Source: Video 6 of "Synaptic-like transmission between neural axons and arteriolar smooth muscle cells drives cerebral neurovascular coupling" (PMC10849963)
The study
The authors ask how neural activity is passed on to arterioles in the mouse cerebral cortex, and whether glutamatergic axons signal directly to arteriolar smooth muscle cells. They use two-photon optogenetics in living, anaesthetised mice.

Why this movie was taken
It is a test of the stimulation method. Axons of glutamatergic neurons in somatosensory cortex carry the light-gated channel ChR2-mCherry (CaMKIIα promoter, virus; magenta) and the calcium sensor GCaMP6s (CMV promoter, virus; green, brighter when calcium rises). The opening frame shows magenta and a later one green. The laser wavelength and power are printed on the frames (for example 920 nm, 80 mW); the same scanning light excites the green signal and can drive ChR2. In the paper 25 mW is used for baseline imaging, and 45 and 80 mW for stimulation. Raising the power can itself brighten the image; the paper used a FITC signal inside vessels as a control for this, but does not say whether FITC is in this movie. Genotype is not stated. The printed clock is probably min:s; frame interval not stated. Scale bar 20 µm.

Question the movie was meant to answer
Does the green calcium signal in the axons change with laser power, and if so, where and when?

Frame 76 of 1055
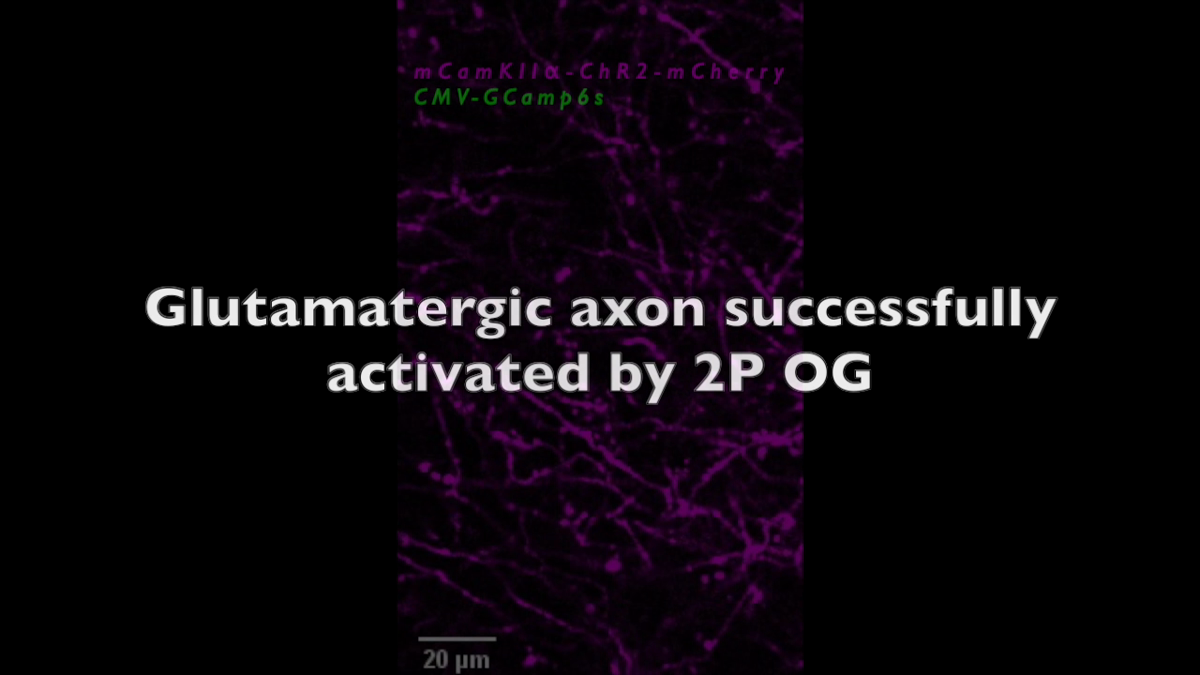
Glutamatergic neurons of the somatosensory cortex have filled this patch of living neuropil with ChR2-mCherry, which marks a mesh of thin, branching processes crossing in many directions with no obvious cell bodies. Many are beaded, with swellings a micrometre or two across. These are probably the varicosities where axons house vesicles and release glutamate, though some rounder spots may be processes passing through the focal plane or clumps of mCherry, and a few thicker stretches could be dendrites.

In such axons, an action potential normally opens voltage-gated calcium channels, and the calcium that enters triggers transmitter release. ChR2 offers a way in by light: it passes cations, depolarises the membrane, and should recruit those calcium channels, besides admitting a little calcium itself. GCaMP6s would report the rise, lagging behind it because the sensor is slow. Its CMV promoter is not neuron-specific, so signal is best assigned to axons where it follows mCherry-labelled processes.

The test is whether raising laser power lifts axonal calcium beyond the brightening that extra excitation alone would give. For now the frame shows only where the channel sits. No GCaMP6s signal, power or clock is displayed, so the axons' calcium state is unknown, and the caption's "successfully activated" remains a claim to check.

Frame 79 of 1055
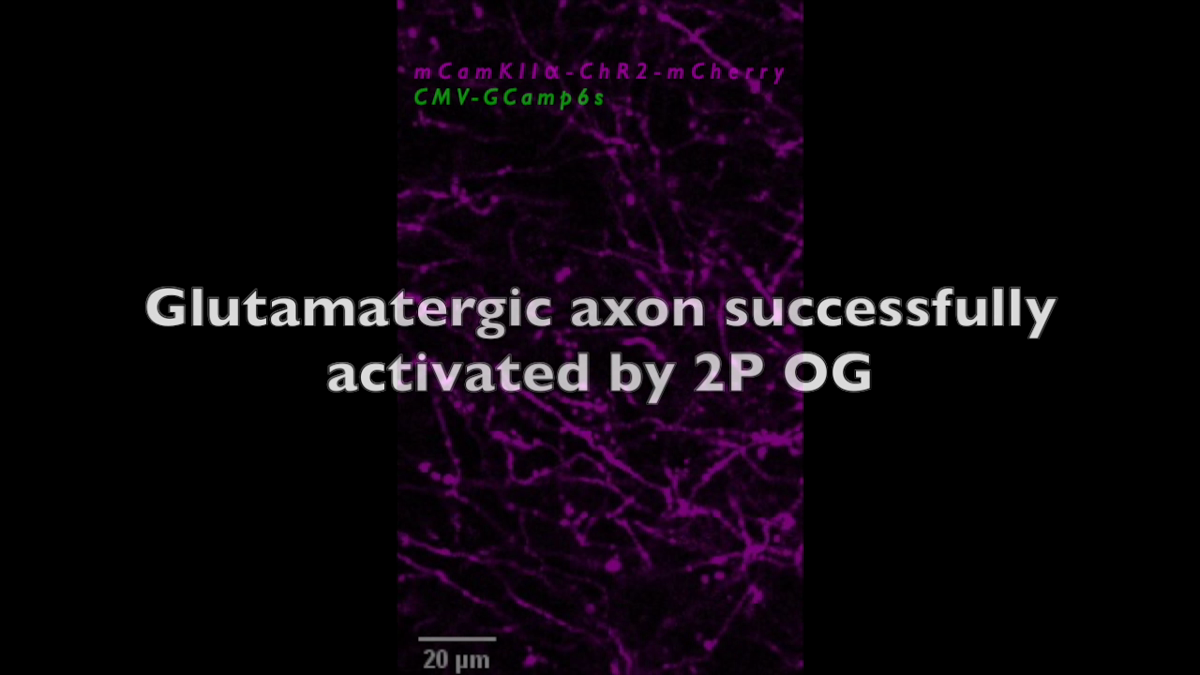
The neurons show no response here: the ChR2-mCherry processes keep the same paths, branches and swellings. Their mCherry brightens evenly along with the printed labels and scale bar while the caption dims, so this is a title fade and not more channel or a stronger drive. mCherry does not sense calcium or channel opening in any case, and GCaMP6s is still not displayed, so axonal calcium remains unknown.

The clearer view does sharpen the anatomy. Several processes meet at knots roughly 5 µm across, too small for a typical pyramidal cell body in full section. They are probably branch points or fibres crossing within the optical slice, though the edge of a cell lying mostly out of focus is possible. Some labelled membrane may therefore be dendritic, so a later calcium rise would be most convincingly axonal along the thin, beaded fibres.

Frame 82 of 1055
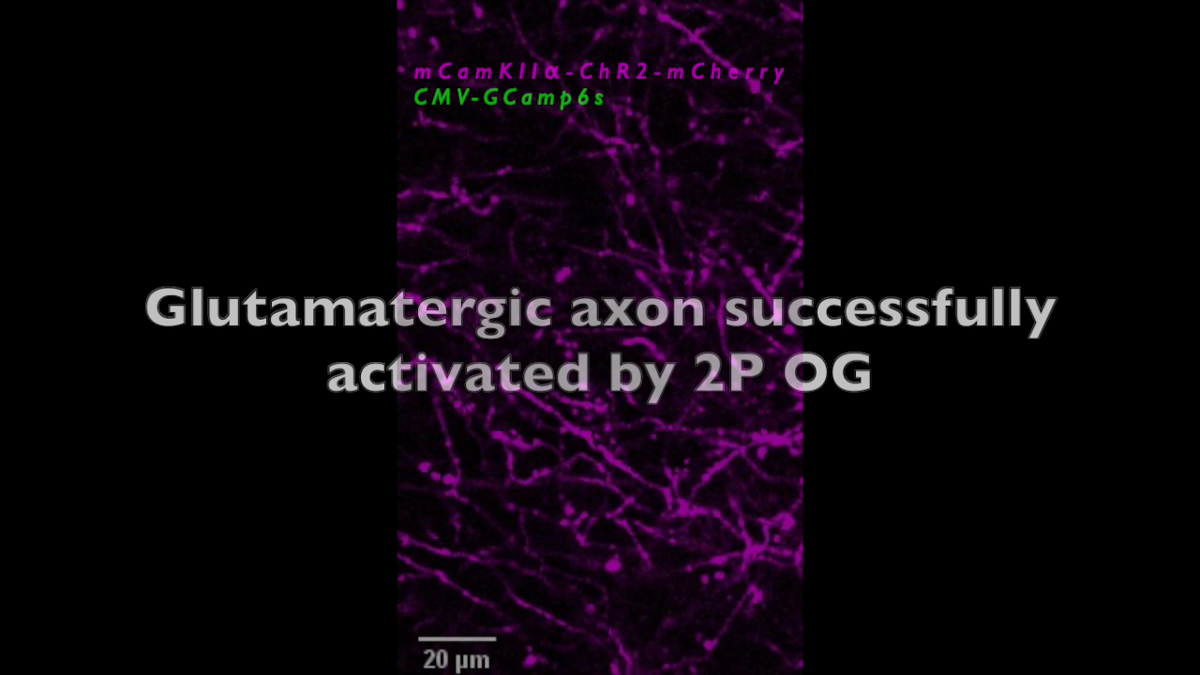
The neurons again show no response. Every ChR2-mCherry process keeps its path, branches and swellings, and the small further brightening is the same title fade, shared by labels and scale bar.

Even the faintest beads hold their pattern, so this is probably one still or averaged picture serving as a map of the channel. If so, the stillness says nothing about how quiet or stable the living tissue is. The map shows which processes carry ChR2, but not whether the light-driven current would be enough to make them fire, which depends on channel density and on how much membrane the scanning focus covers. GCaMP6s, laser power and clock are still not displayed, so axonal calcium remains unknown.

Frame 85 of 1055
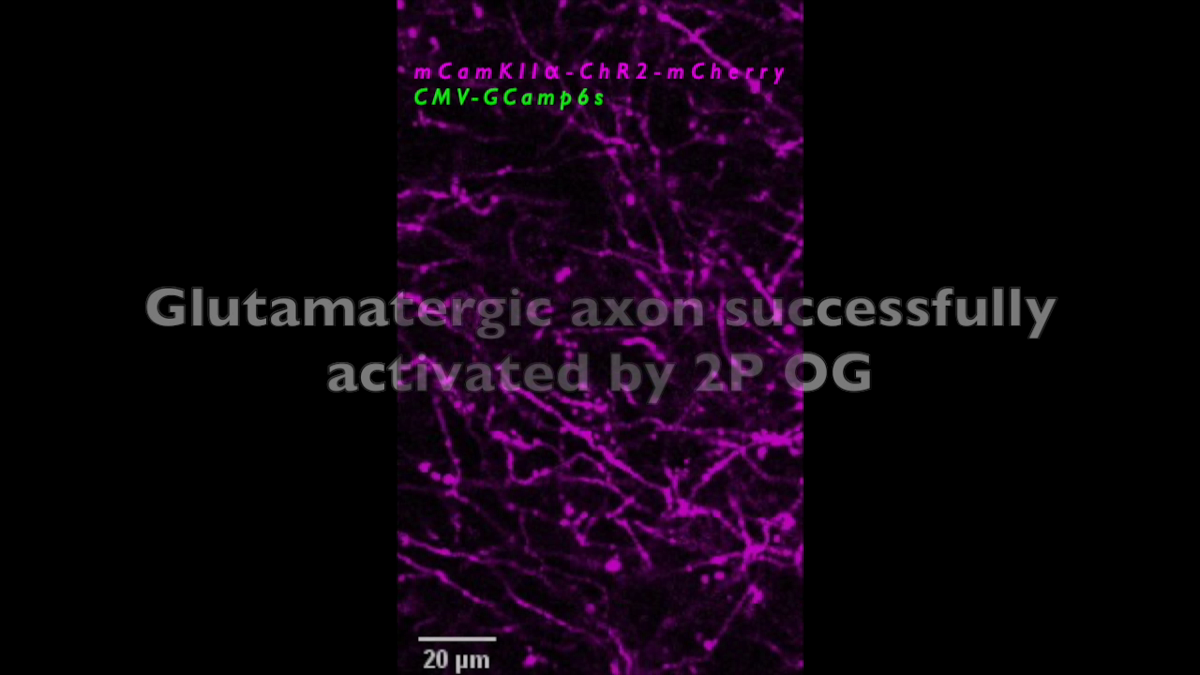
The neurons again show no response: the ChR2-mCherry processes keep every path, branch and bead, and they brighten together with the labels and scale bar as the title fades. This fits the earlier reading of a single still map, so it carries no information about firing or calcium.

The clearer map shows faint, grainy mCherry between the two knots that sit close together, over roughly 10 µm. ChR2 sits in the membrane, so a cell body cut through its middle should appear as a rim around a darker interior, and no clear rim is visible. The haze is more likely fine neuropil or processes just out of focus, though a cell grazed at its edge remains possible. The dark gaps elsewhere mean only that little labelled membrane lies there; they probably hold unlabelled neurites, glia or vessels. GCaMP6s and laser power are still not displayed, so axonal calcium remains unknown.

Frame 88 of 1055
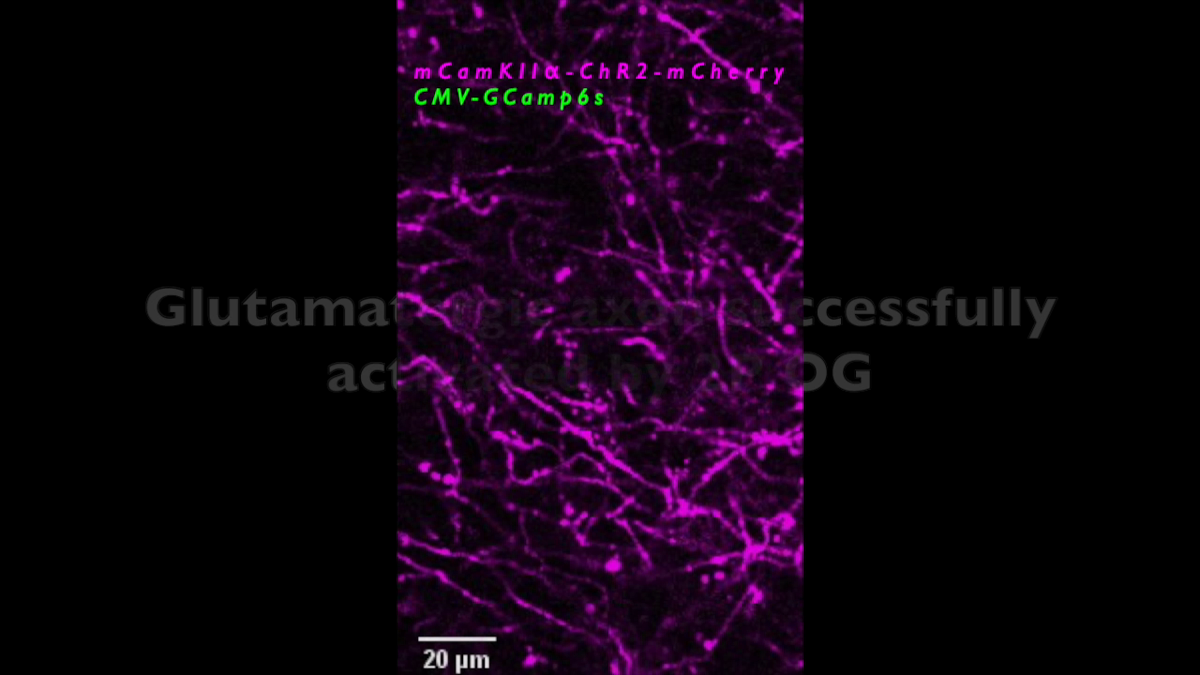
The neurons show no response: the ChR2-mCherry processes keep the same paths, branches and beads, and their brightening is still the title fade. This continues to fit a single still map of where the channel sits, with no information about firing.

As the caption clears, it uncovers a faint, grainy, roundish patch of mCherry about 10 µm across, beside one of the labelled processes. Its outline looks slightly brighter than its middle, so my first note's "no obvious cell bodies" now needs a caveat. It could be a weakly labelled cell body, with ChR2 in its membrane, or fine labelled neurites wrapped around an unlabelled cell or a capillary cut across; one plane cannot separate these. If it is a ChR2-bearing soma, light there could start spikes that travel into its axon, so calcium in nearby fibres need not come from direct axonal stimulation. GCaMP6s and laser power are still not displayed, so axonal calcium remains unknown.

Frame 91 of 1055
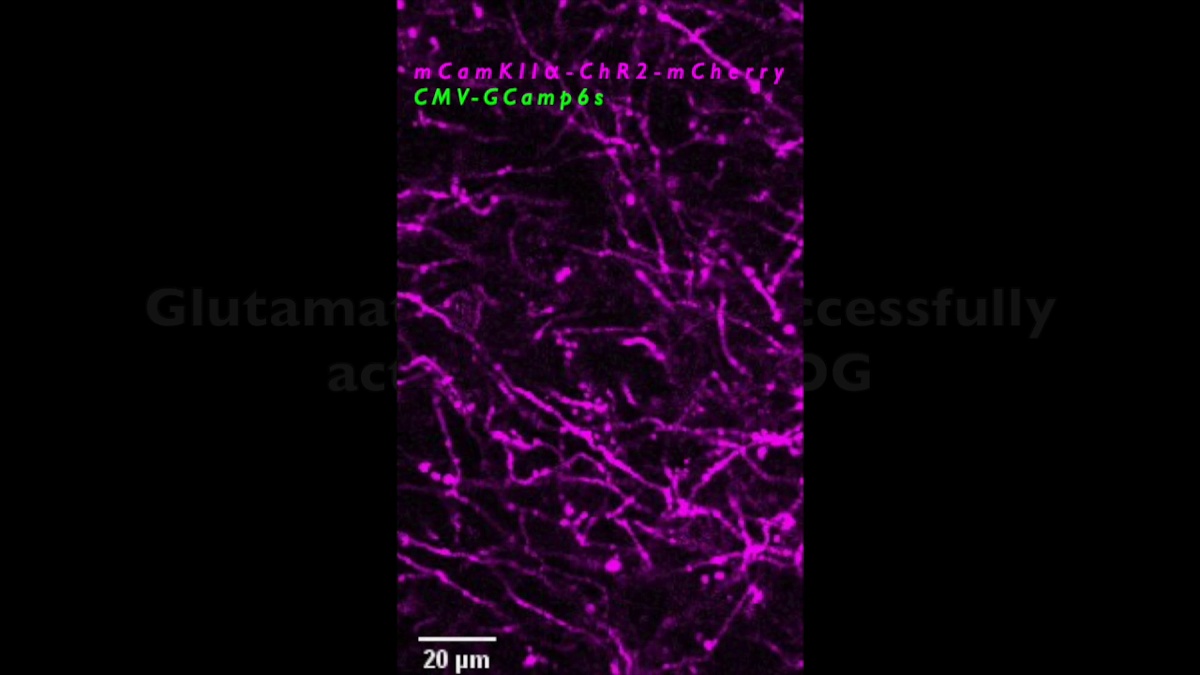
The neurons show no response: the ChR2-mCherry processes keep every path, branch and bead as the title fade finishes, still consistent with a single still map of the channel. The roundish patch beside one process persists with the caption almost gone, so the lettering did not create it. Its edge remains faint and broken, which leaves a weakly labelled soma and neurites curling around an unlabelled cell or capillary all possible.

Several processes, including a smooth, curved one about 15 µm long, stop abruptly, probably because they leave the thin optical slice rather than end there. This matters for the test: two-photon light should open ChR2 mainly where membrane lies in the scanned plane, but a spike started there would travel along the axon beyond it, and spikes from elsewhere could enter. GCaMP6s and laser power are still not displayed, so axonal calcium remains unknown.

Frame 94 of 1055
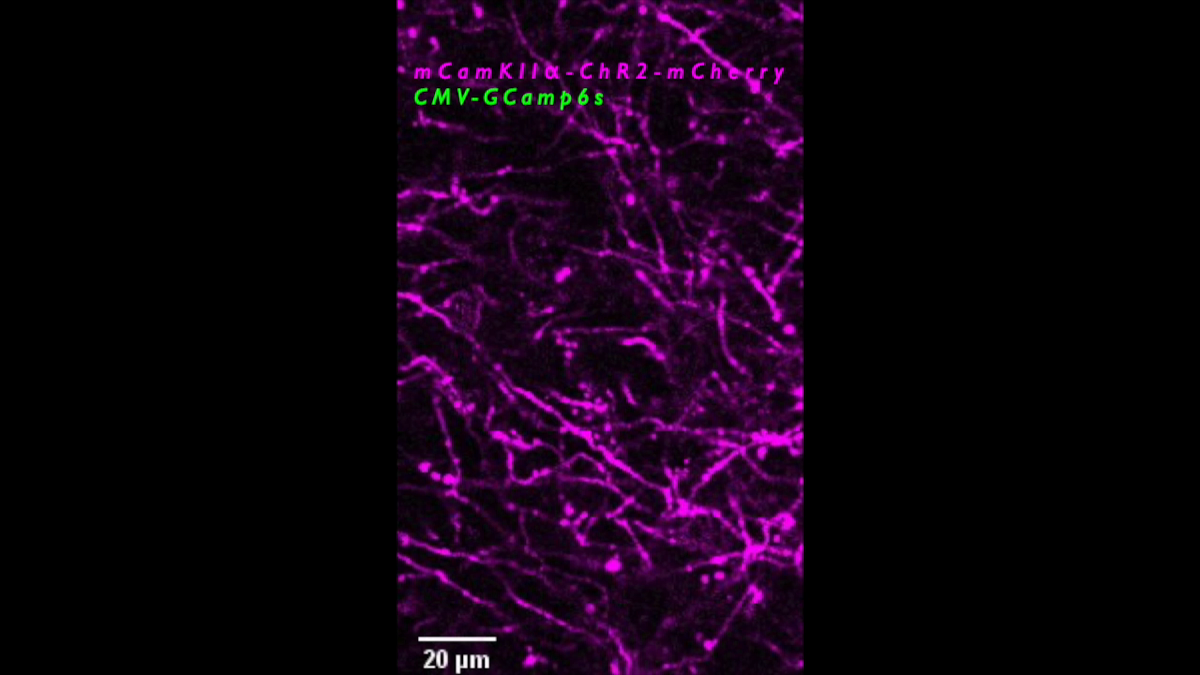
The neurons show no response: with the caption gone, the ChR2-mCherry processes hold every path, branch and bead at a steady brightness. This supports the single still map and confirms that the earlier brightening was only the title fade, not a change in the cells.

The roundish patch beside one process remains, with faint curved streaks inside it as well as along its edge. That leans slightly toward fine neurites curling over or around a cell or a small vessel, since a soma cut through its middle should have one membrane rim, but a soma grazed at its surface could also look like this.

The knot near the lower edge of the map sends out several processes in different directions. It could be a dendritic branch point or simply crossing fibres, so it is a poor place to judge axonal calcium. GCaMP6s and laser power are still not displayed, so axonal calcium remains unknown.

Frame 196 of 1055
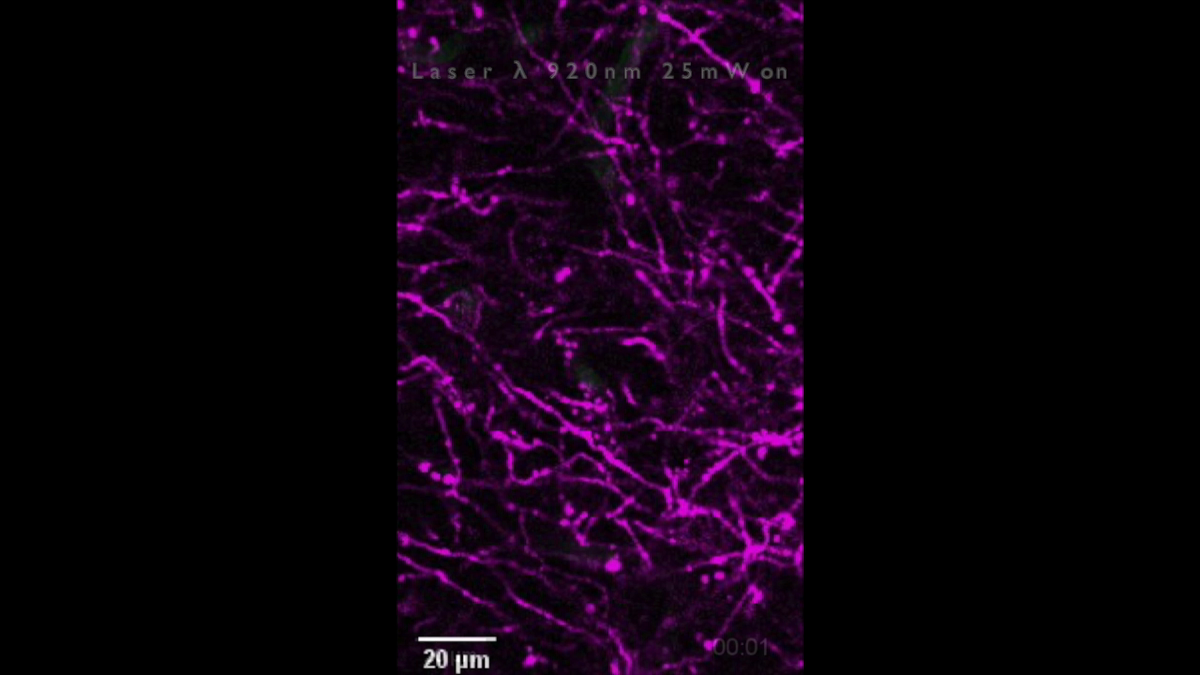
The recording at baseline power (920 nm, 25 mW) is starting to appear, but it shows no response yet. The green signal is fading in over the still ChR2-mCherry map, so its appearance is not a calcium rise.

What is new is where it lies. The faint signal fills broad shapes and does not trace the thin, beaded axons: a band about 6 µm wide and 40 µm long crosses several labelled fibres, and there are a few rounder patches. If this is GCaMP6s, the CMV promoter may be driving it in cell bodies, thick dendrites or glia. The band could also be a capillary, if FITC or labelled vessel-wall cells contribute. Axons may still hold GCaMP6s too dim to see at resting calcium, especially mid-fade.

Green signal also appears at the roundish patch beside one process, so a round structure does sit there. It could be a cell or a capillary cut across, with neurites curling around it; whether it carries ChR2 cannot be read from a patch this faint.

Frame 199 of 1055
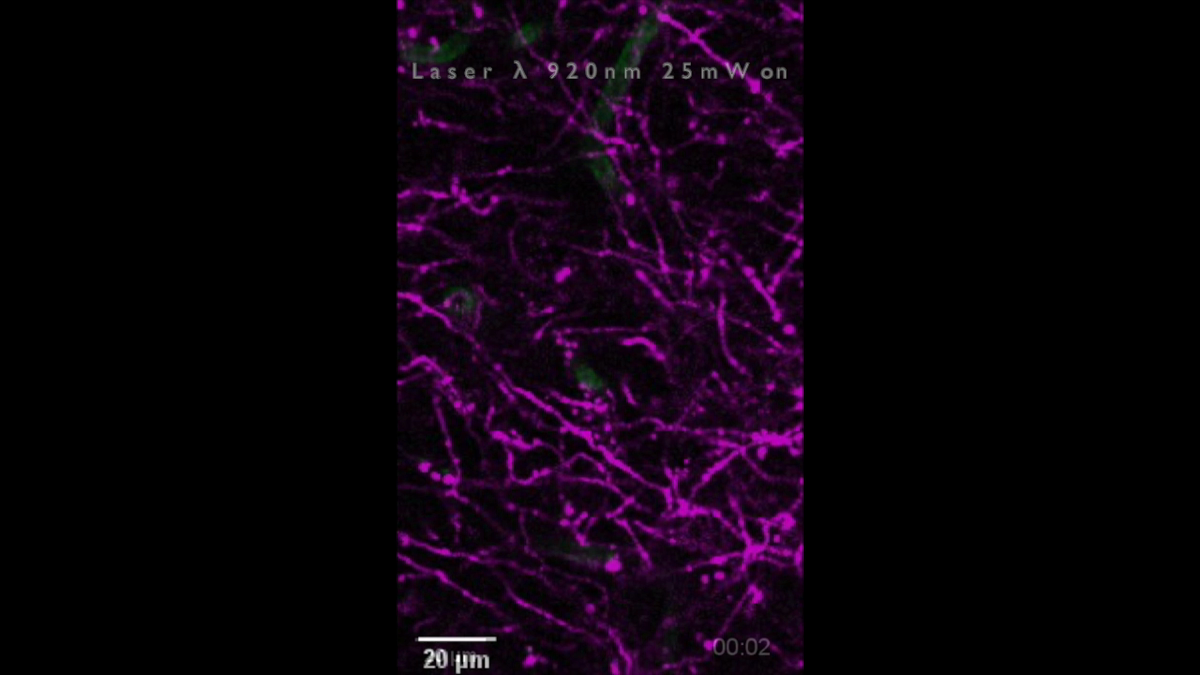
The neurons show no calcium response yet: all the green structures gain brightness together while the ChR2-mCherry map dims slightly, as expected from a cross-fade into the 25 mW recording. The clock has moved to 00:02, but the fade would mask any small calcium change.

The clearer green signal sharpens its likely sources. The long band and the shorter segments near it have smooth sides and a fairly even width of about 6 µm, without beads or tapering. That fits capillaries better than axons or dendrites, so plasma dye is a serious possibility, as is labelled vessel wall. If it is dye, brightening there at higher power would report excitation, not calcium.

The green at the roundish mCherry patch forms a ring or crescent around a darker core, roughly 9 µm across. A cell body could look like this, because GCaMP6s is usually kept out of the nucleus, but so could a capillary cut across, with a bright rim of plasma or labelled wall. The thin beaded axons still show no distinct GCaMP6s signal.

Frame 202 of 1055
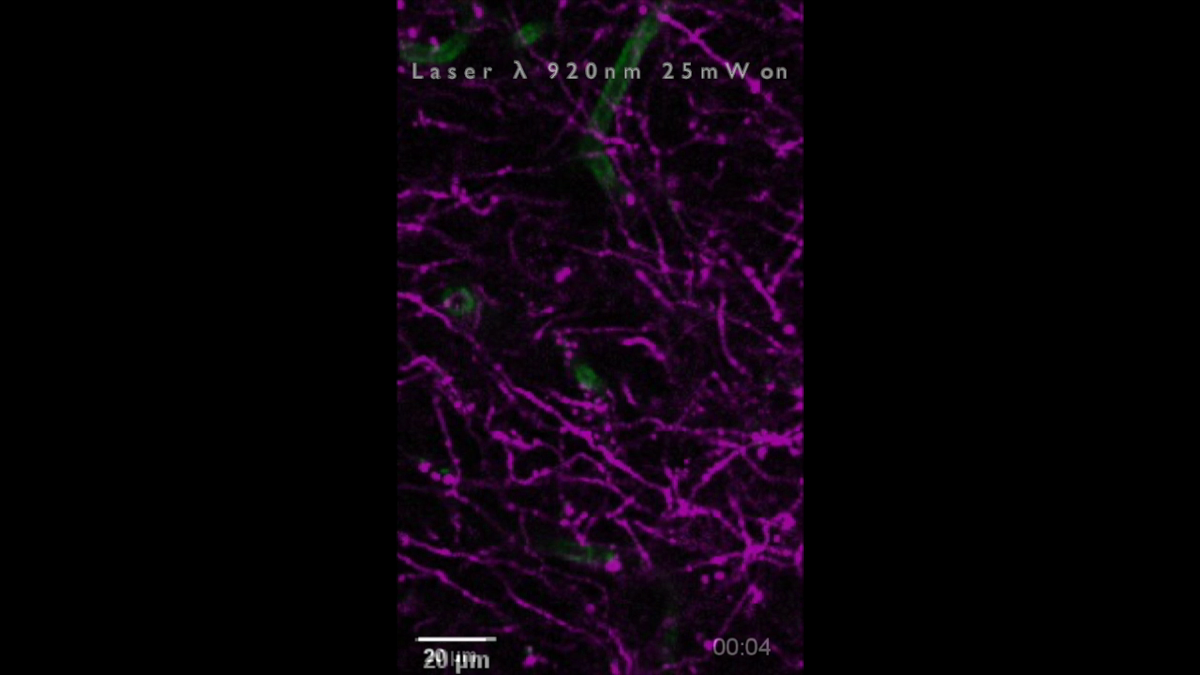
The neurons still show no calcium response at 25 mW. Every green structure brightens together while the ChR2-mCherry map dims a little more, so the cross-fade explains the change. The clock gained two seconds over three movie frames, so playback is compressed, and a GCaMP6s transient lasting a few seconds could pass in only a handful of frames.

The ring is now nearly complete around its dark core, and the curved mCherry streak lies mostly outside it, along one side. A ChR2-bearing soma should carry mCherry around its own rim, so that reading weakens. A capillary cut across now seems at least as likely as a cell without ChR2, with a neurite running past it. Either labelled wall or dyed plasma could make the ring, because red cells travelling along a vessel's centre exclude dye and can leave a bright sleeve around a dark core. The beaded axons show no distinct GCaMP6s signal, so their resting calcium remains unreadable.

